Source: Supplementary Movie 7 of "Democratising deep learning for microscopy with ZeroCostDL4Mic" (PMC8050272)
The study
The authors package deep-learning image-analysis networks into cloud notebooks for users who do not code, and try them on microscopy data. One network, Noise2Void, is a self-supervised denoising method that needs no paired clean images.

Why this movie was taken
It is the test of the 3D Noise2Void notebook on live imaging. An A2780 ovarian carcinoma cell transiently expressing lifeact-RFP (actin cytoskeleton) is filmed on a matrix made by fibroblasts and labelled with Alexa Fluor 488 fibronectin. Spinning-disk confocal, 63x oil objective. Top row: raw images; bottom row: the same images after Noise2Void (N2V). Columns: lifeact-RFP, fibronectin (both in a black-red-yellow-white intensity scale), and the merge (fibronectin magenta, lifeact-RFP green). For each channel the network was trained on one Z stack from one time point, then applied to the rest. The file opens on single Z planes (labelled Z = 01) and ends on maximum projections with a clock in minutes (last frame 141 min). The time interval and Z step are not stated. Scale bar 25 µm.

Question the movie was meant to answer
How do the raw and processed images compare in each channel, across depth and over time, and what do the cell and matrix do?

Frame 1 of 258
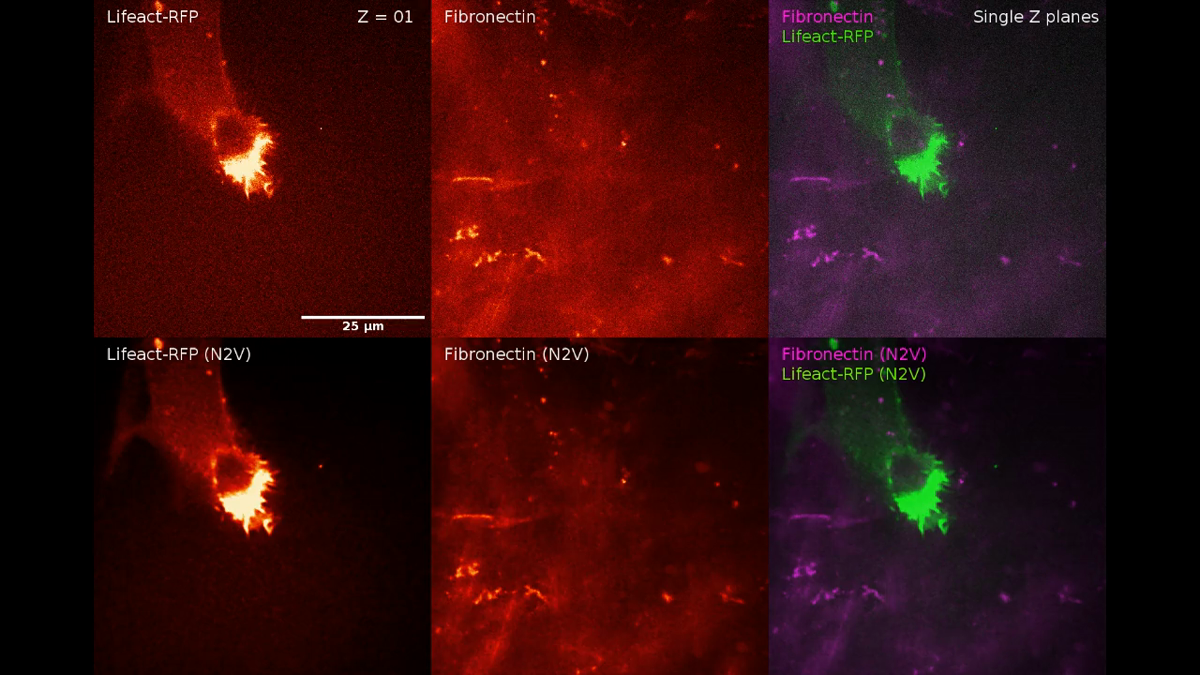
An ovarian carcinoma cell sits on fibroblast-made matrix with its F-actin strongly polarised. Lifeact-RFP, which binds actin filaments, is concentrated in a cap about 10 µm across at one end, with short spikes pointing outward, while the elongated body behind is much dimmer. The cap is probably the leading protrusion, but one frame cannot show direction. A rounded zone just behind it excludes lifeact and could be the nucleus or a large vacuole.

Cells on such matrix normally grip fibronectin through integrins, chiefly α5β1, and couple these to actin that pushes the front and contracts the body. In other work, A2780 cells on cell-derived matrix make long filopodia-like actin spikes when α5β1 recycling is stimulated, and broader lamellipodia when it is not (PMC4854413); no treatment is stated here. Labelled fibronectin forms a few short fibres and bright clumps within a diffuse haze, with no obvious alignment to the cell; much of the network may lie in other planes.

The experiment asks whether denoising preserves these structures through depth and time. Noise2Void suppresses the background grain yet keeps the spikes, the lifeact-poor zone and the fibres. It also clarifies a thin, branched process beside the body, barely detectable in the raw plane and so plausibly real. Whether the cap advances or the matrix is pulled remains to be seen.

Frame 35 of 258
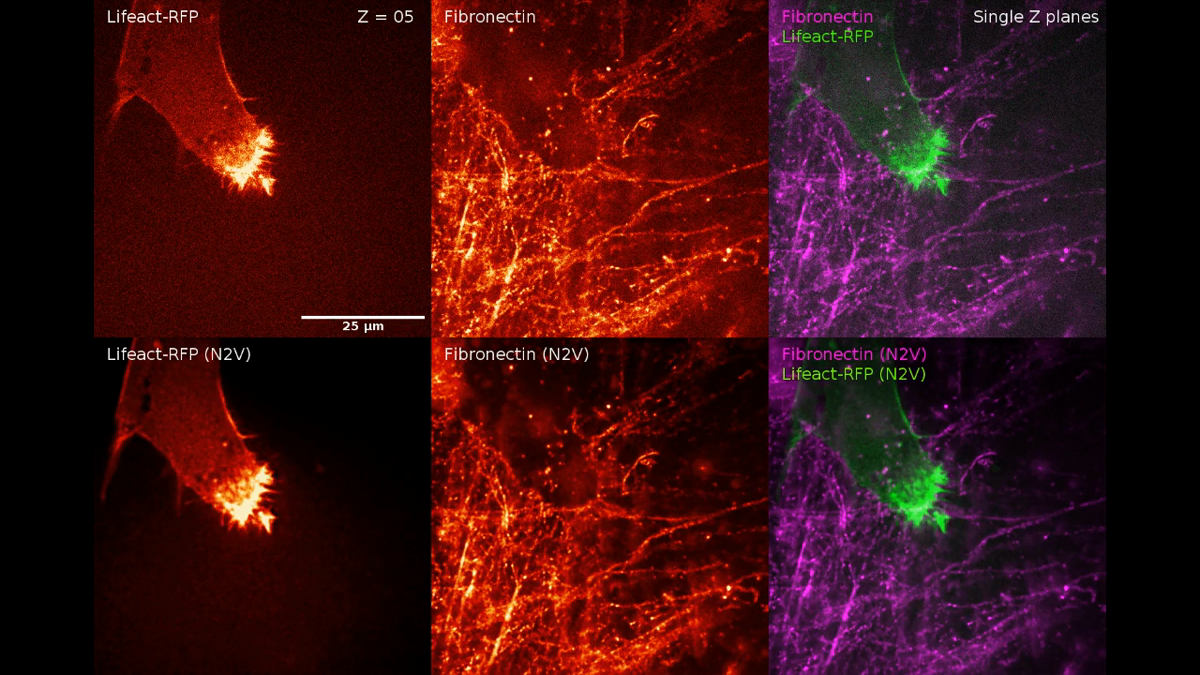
The cell is being optically sectioned, not watched through time, so the new structures from Z = 01 to 05 reveal depth, not matrix assembly. The fibroblast-made fibronectin forms a dense, beaded meshwork ahead of the cell and along one flank, and is sparser under much of the body. These planes probably run toward the cell's adherent side.

The actin cap spans all five planes, resolving into separate spikes at Z = 05. Fibronectin fibres meet at its tip and extend outward, placing actin-rich protrusions where integrin adhesions could grip the matrix; traction is not yet shown. The lifeact-poor zone is emptiest at Z = 01–02 and fills with actin by about Z = 04, so it has a floor, but its roof lies above the first plane. A nucleus, a vacuole or a cup open on the upper surface all remain possible. Fibronectin spots within the cell outline could be endocytosed matrix, or fragments above or below it.

The branched process is now clear in the raw plane too, confirming that Noise2Void recovered it rather than inventing it. The network is not always faithful, however: a pinpoint outside the cell, present in the raw data only at Z = 01, becomes a rounder spot there and is copied into Z = 02, where the raw image is empty.

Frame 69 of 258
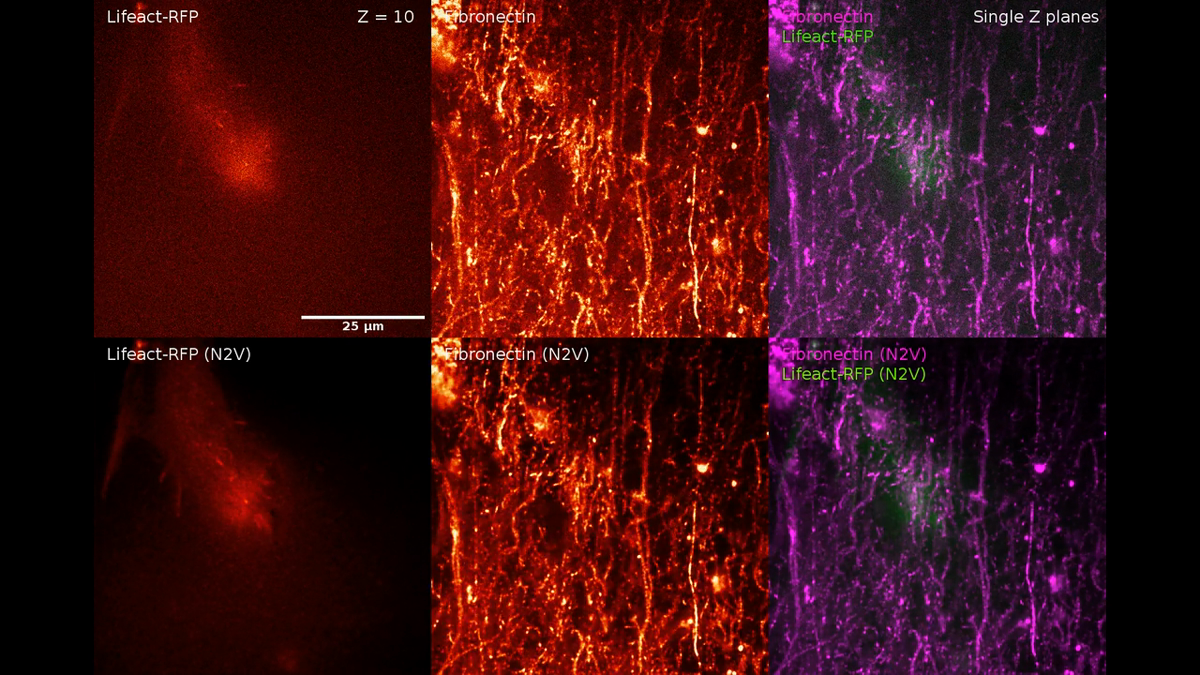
The cell's adherent side gives way to the matrix beneath it, supporting the earlier guess that the planes run downward. The actin cap shrinks to a spiky rim by Z = 07–08, and by Z = 10 lifeact is mostly out-of-focus haze with a few short streaks, which might be thin protrusions or adhesion-linked actin dipping into the matrix. The branched flank process is sharpest at Z = 07, a few planes deeper than the brightest part of the cap, and is almost gone by Z = 10. It therefore lies near the underside of the cell, where a process gripping the matrix would be expected, rather than well below the body.

The matrix is layered. Fibronectin fans out around the cap at Z = 05, includes thick oblique bundles at Z = 06–07, and becomes long, roughly parallel fibres at a different angle by Z = 09–10. Fibroblasts commonly align the fibronectin they assemble, so successive layers could record different fibroblast orientations.

Short, dense, wavy fibres lie directly under the cap beside a fibronectin-poor pocket. The cell may have gathered them by integrin-mediated pulling, but this could be pre-existing texture; only the time series can tell.

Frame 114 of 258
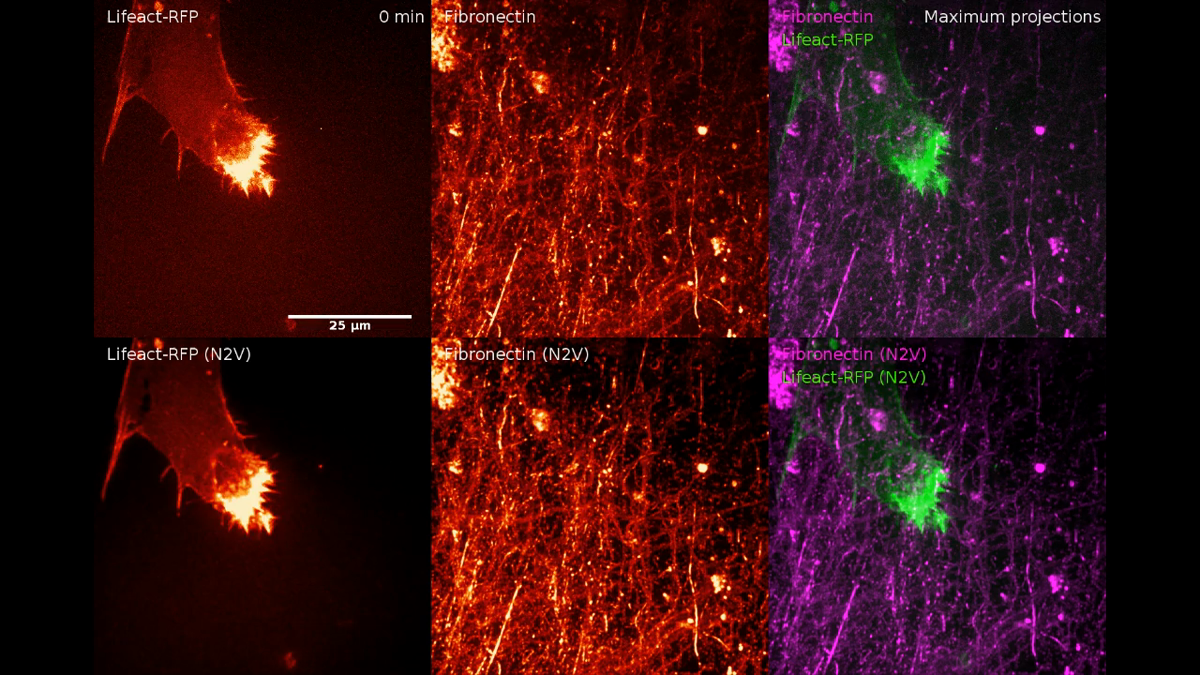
The cell has been left behind in depth: from Z = 11 to 13 lifeact is only a blurred patch, while fibronectin continues without it. The wavy fibres under the cap thin out, giving way to sparser, curving, branched strands that meet at bright clumps. These could be anchorage points where fibroblasts deposited matrix near the substrate, or just aggregates. A faint outline of body and flank process persists after Noise2Void, but the raw process is nearly at background here, so this is out-of-focus light rather than structure in these planes.

The 0 min maximum projection gathers the cell into one view and is the baseline for movement. F-actin forms a dense, spiked cap around the lifeact-poor compartment, and thinner cortical actin lines the body. The body's edge curves inward between slender flank processes, as expected if adhesions hold their tips while contractile cortex pulls between them. Fibronectin beneath the cap now overlaps it only in projection, so contact cannot be assumed.

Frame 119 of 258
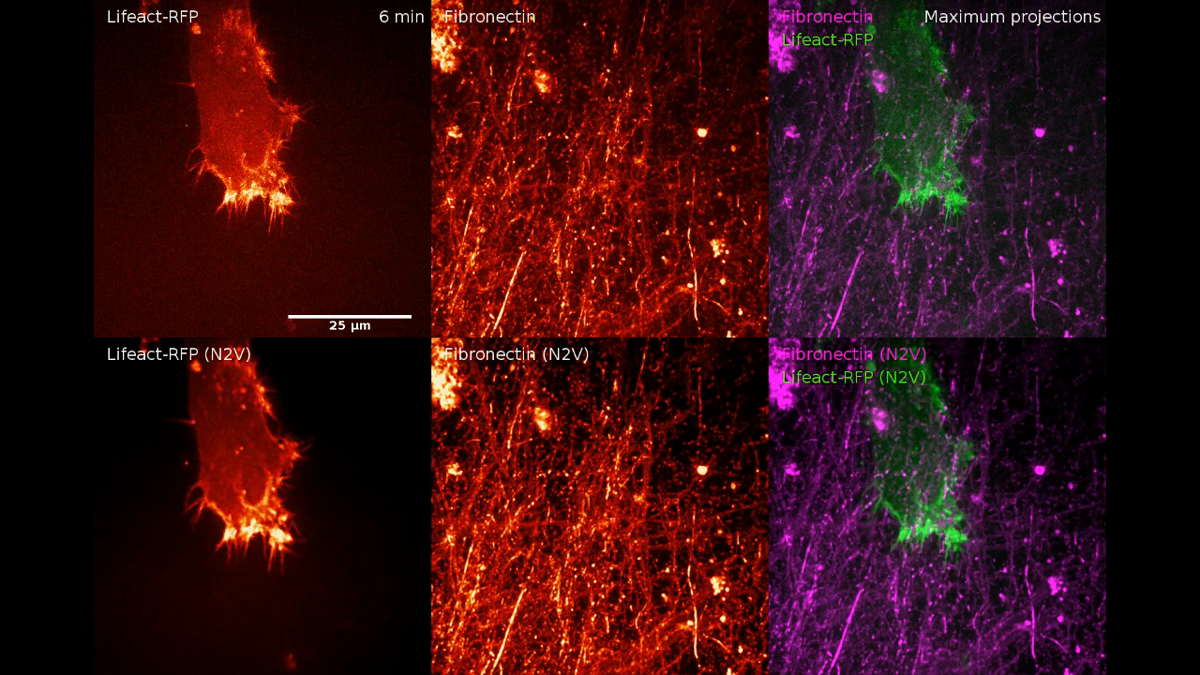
The cell pushes its front forward while releasing its flank, so the actin cap is indeed the leading end. Its tip gains roughly 3–4 µm in 6 min, and by 3 min a second actin-rich, spiked protrusion appears on the opposite flank from the long processes. By 6 min the compact cap has spread into a broader front with separate foci and longer spikes, probably through new actin assembly at several sites.

The long flank processes shorten by 3 min and are almost gone by 6 min, as that edge sweeps inward by about 10 µm. This fits adhesion release followed by myosin-driven contraction.

Fibronectin fibres near the retracting flank seem to shift and tilt the same way, while distant fibres and clumps hold still. That suggests local pulling, although individual fibres are hard to match.

The original lifeact-poor zone is lost by 3 min, and a smaller actin-rimmed pocket lies near the front at 6 min. This favours a transient vacuole or membrane fold over the nucleus.

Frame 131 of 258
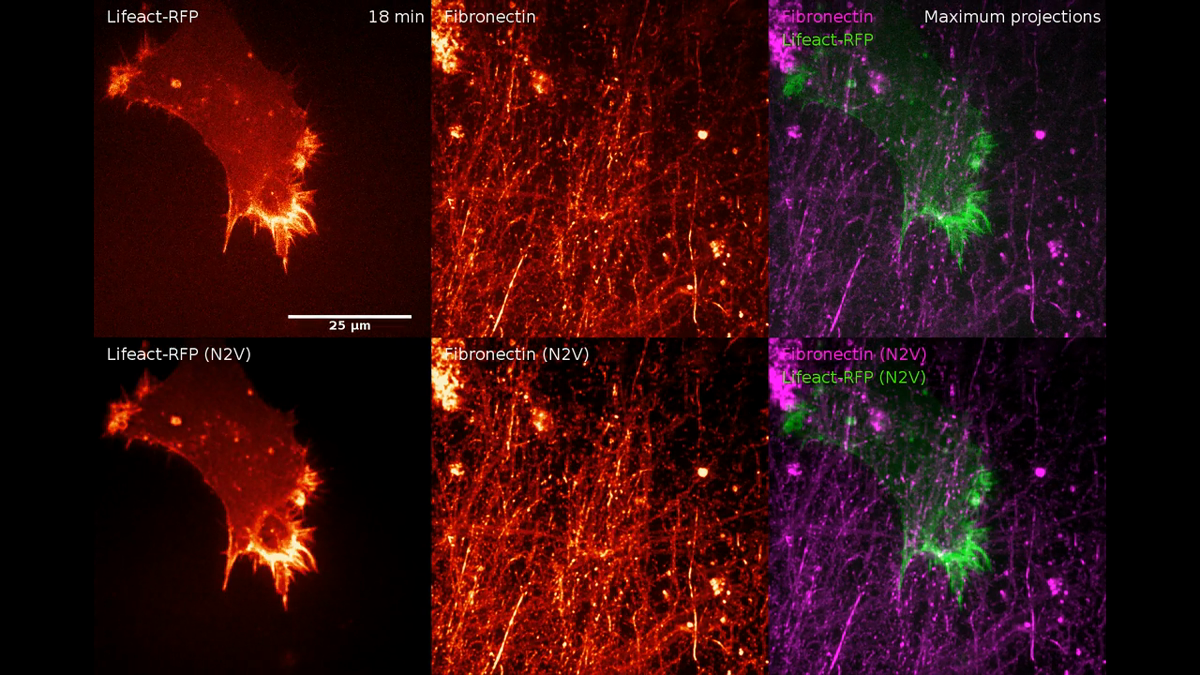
The cell now splits its protrusive effort between two directions instead of simply following the old front. From 9 min, the flank that had just retracted sends out a new actin-rich protrusion, which reaches about 15–18 µm by 18 min and ends beside a large fibronectin clump that was already there. Adhesion to that clump may stabilise it, though the projection cannot prove contact. The smooth, concave edge between the two fronts fits contractile cortex held between adhesions.

The original front meanwhile splits into two prongs by 9 min, and one extends a long actin spike. Its dense actin thins until about 15 min, then a broad spiked rim rebuilds by 18 min as the long spike shortens, suggesting repeated assembly and disassembly.

A lifeact-poor, actin-rimmed pocket again lies behind this rim, clearest after Noise2Void, supporting a transient front-associated structure such as a macropinosome or membrane fold. Most fibronectin holds its position; a brighter patch under the front could be local gathering, but sustained pulling is not established.

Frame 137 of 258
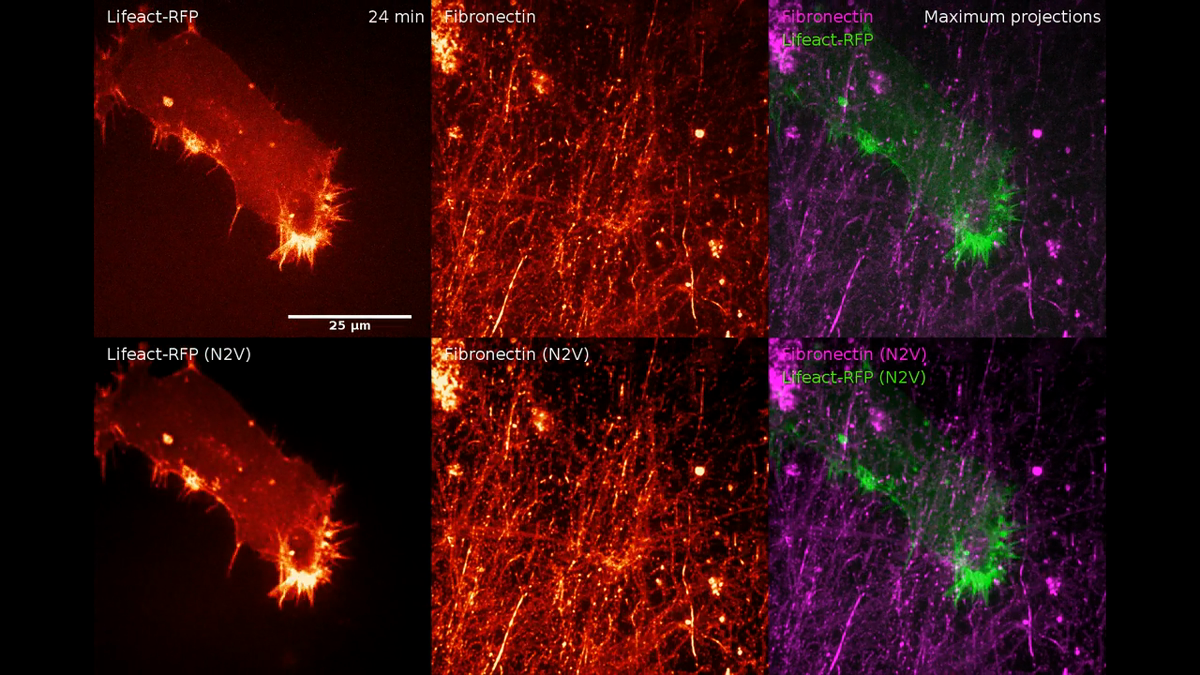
The cell draws its body into a band between two opposing fronts, both still protruding. The edge opposite the concave flank sweeps into view and straightens by 24 min, leaving one pointed corner that may mark a remaining adhesion. Contraction or forward flow of the body would explain this, but neither is labelled.

The original front advances about 6 µm toward its outer side. Its long spike forks by 21 min and is gone as a separate process by 24 min, while shorter spikes fan around the rim. The prong at the inner corner thins and shortens, like a retraction fibre. The second front spreads beyond the field by 24 min, and a new spiked actin focus breaks out on the formerly smooth concave edge.

The lifeact-poor pocket persists and travels with the front, so "transient" was too strong; a vacuole or fold remains plausible. Beneath it, a tangled fibronectin patch becomes denser and shifts the same way while distant clumps barely move, strengthening the case for local pulling.

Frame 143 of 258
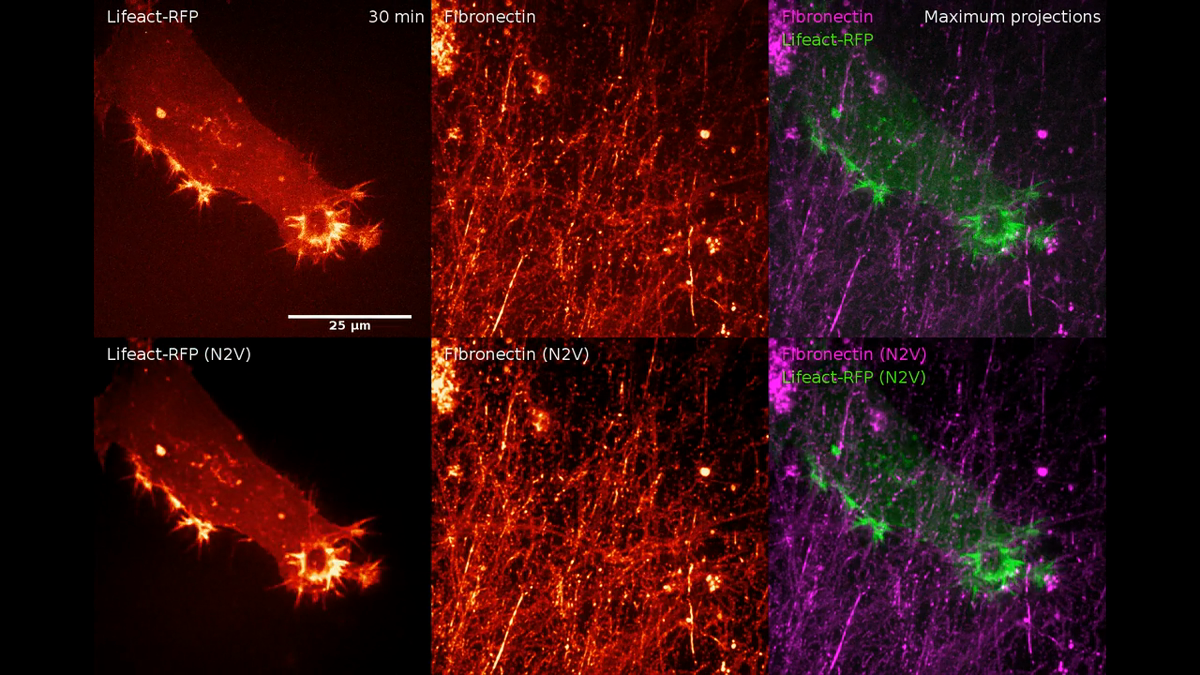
The cell remodels its leading cap into an actin ring while continuing to reach outward. The spikes cluster into a jagged mass by 27 min; by 30 min dense F-actin encircles the lifeact-poor pocket, which has moved only about 3 µm forward while the outermost tip has gained about 7 µm. Actin assembling around a vacuole, an open macropinocytic cup or a membrane fold could all produce this; the projection cannot say which cell surface it is on.

Beyond the ring, a separate actin-rich tuft extends toward a pre-existing fibronectin clump, and another spiked arm emerges nearby. The adjoining body edge moves inward, narrowing the neck behind the front as contraction would.

The opposite flank first smooths into a cable-like actin band at 27 min, consistent with tension, then breaks into several spiked foci. The pointed corner is lost as the body spreads out of view there. Curved actin wisps across the body could be dorsal ruffles or actin on internal membranes.

The tangled fibronectin patch becomes less distinct between 27 and 30 min and its pattern can barely be matched, while distant clumps are unchanged. A sudden local release or rearrangement would explain this, so sustained gathering is less certain.

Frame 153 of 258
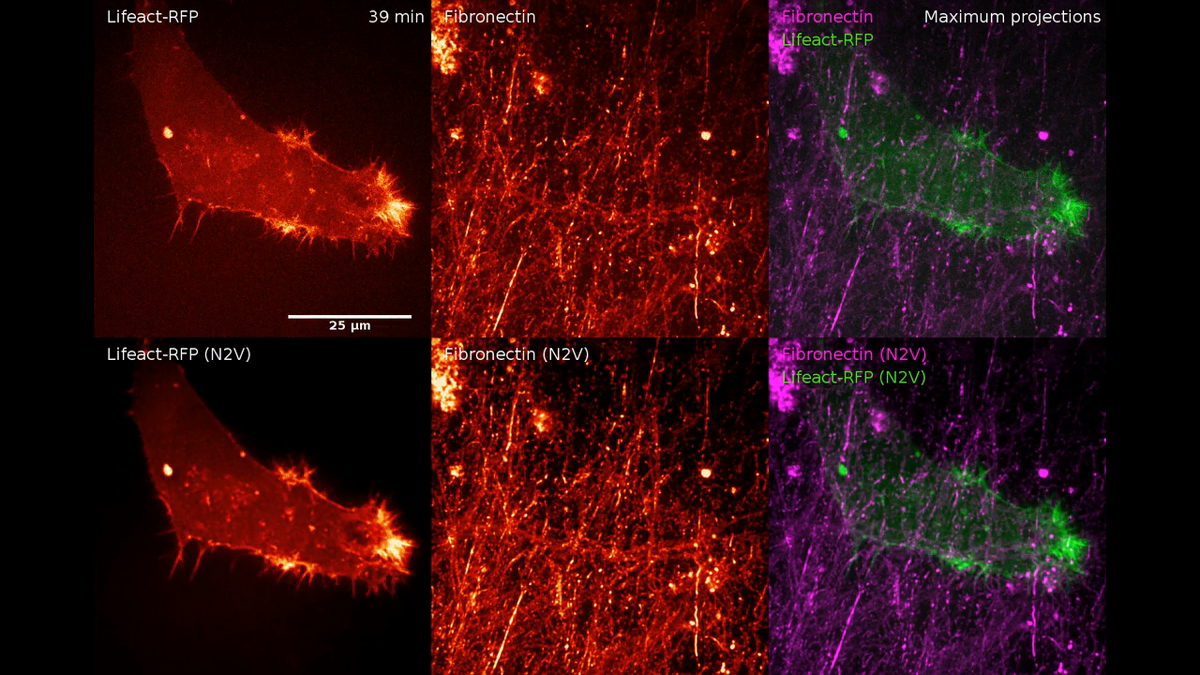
The cell is resolving its two-front contest in favour of the original front, and the opposite end now behaves more like a rear. The spiked foci there fade as that edge moves about 5 µm inward, leaving a smooth concave border with slender processes at its corner, probably retraction fibres. A bright lifeact spot inside the body shifts about 4 µm with it, so the body itself seems to be moving.

At the front, the detached tuft merges with the ring by 33 min while a thin, actin-poor sheet spreads beside it. That flank fills in by 36 min, reversing the earlier neck narrowing. By 39 min dense actin is concentrated on the ring's forward side and the lifeact-poor pocket fades, which fits a closing cup or flattening fold, though a shrinking vacuole is possible. A new spiked protrusion appears on the other flank, so side exploration continues.

Fibronectin strands under the front shift about 1–1.5 µm along the cell axis by 36 min. The fibronectin clump that the front is crossing loosens into separate spots and roughly doubles its spread as they shift a couple of micrometres toward the cell, while a clump away from the front stays compact. Local pulling is the likeliest cause, though the front could also push the spots apart. The 39 min fibronectin image only repeats the 36 min one, so it adds nothing about the matrix.

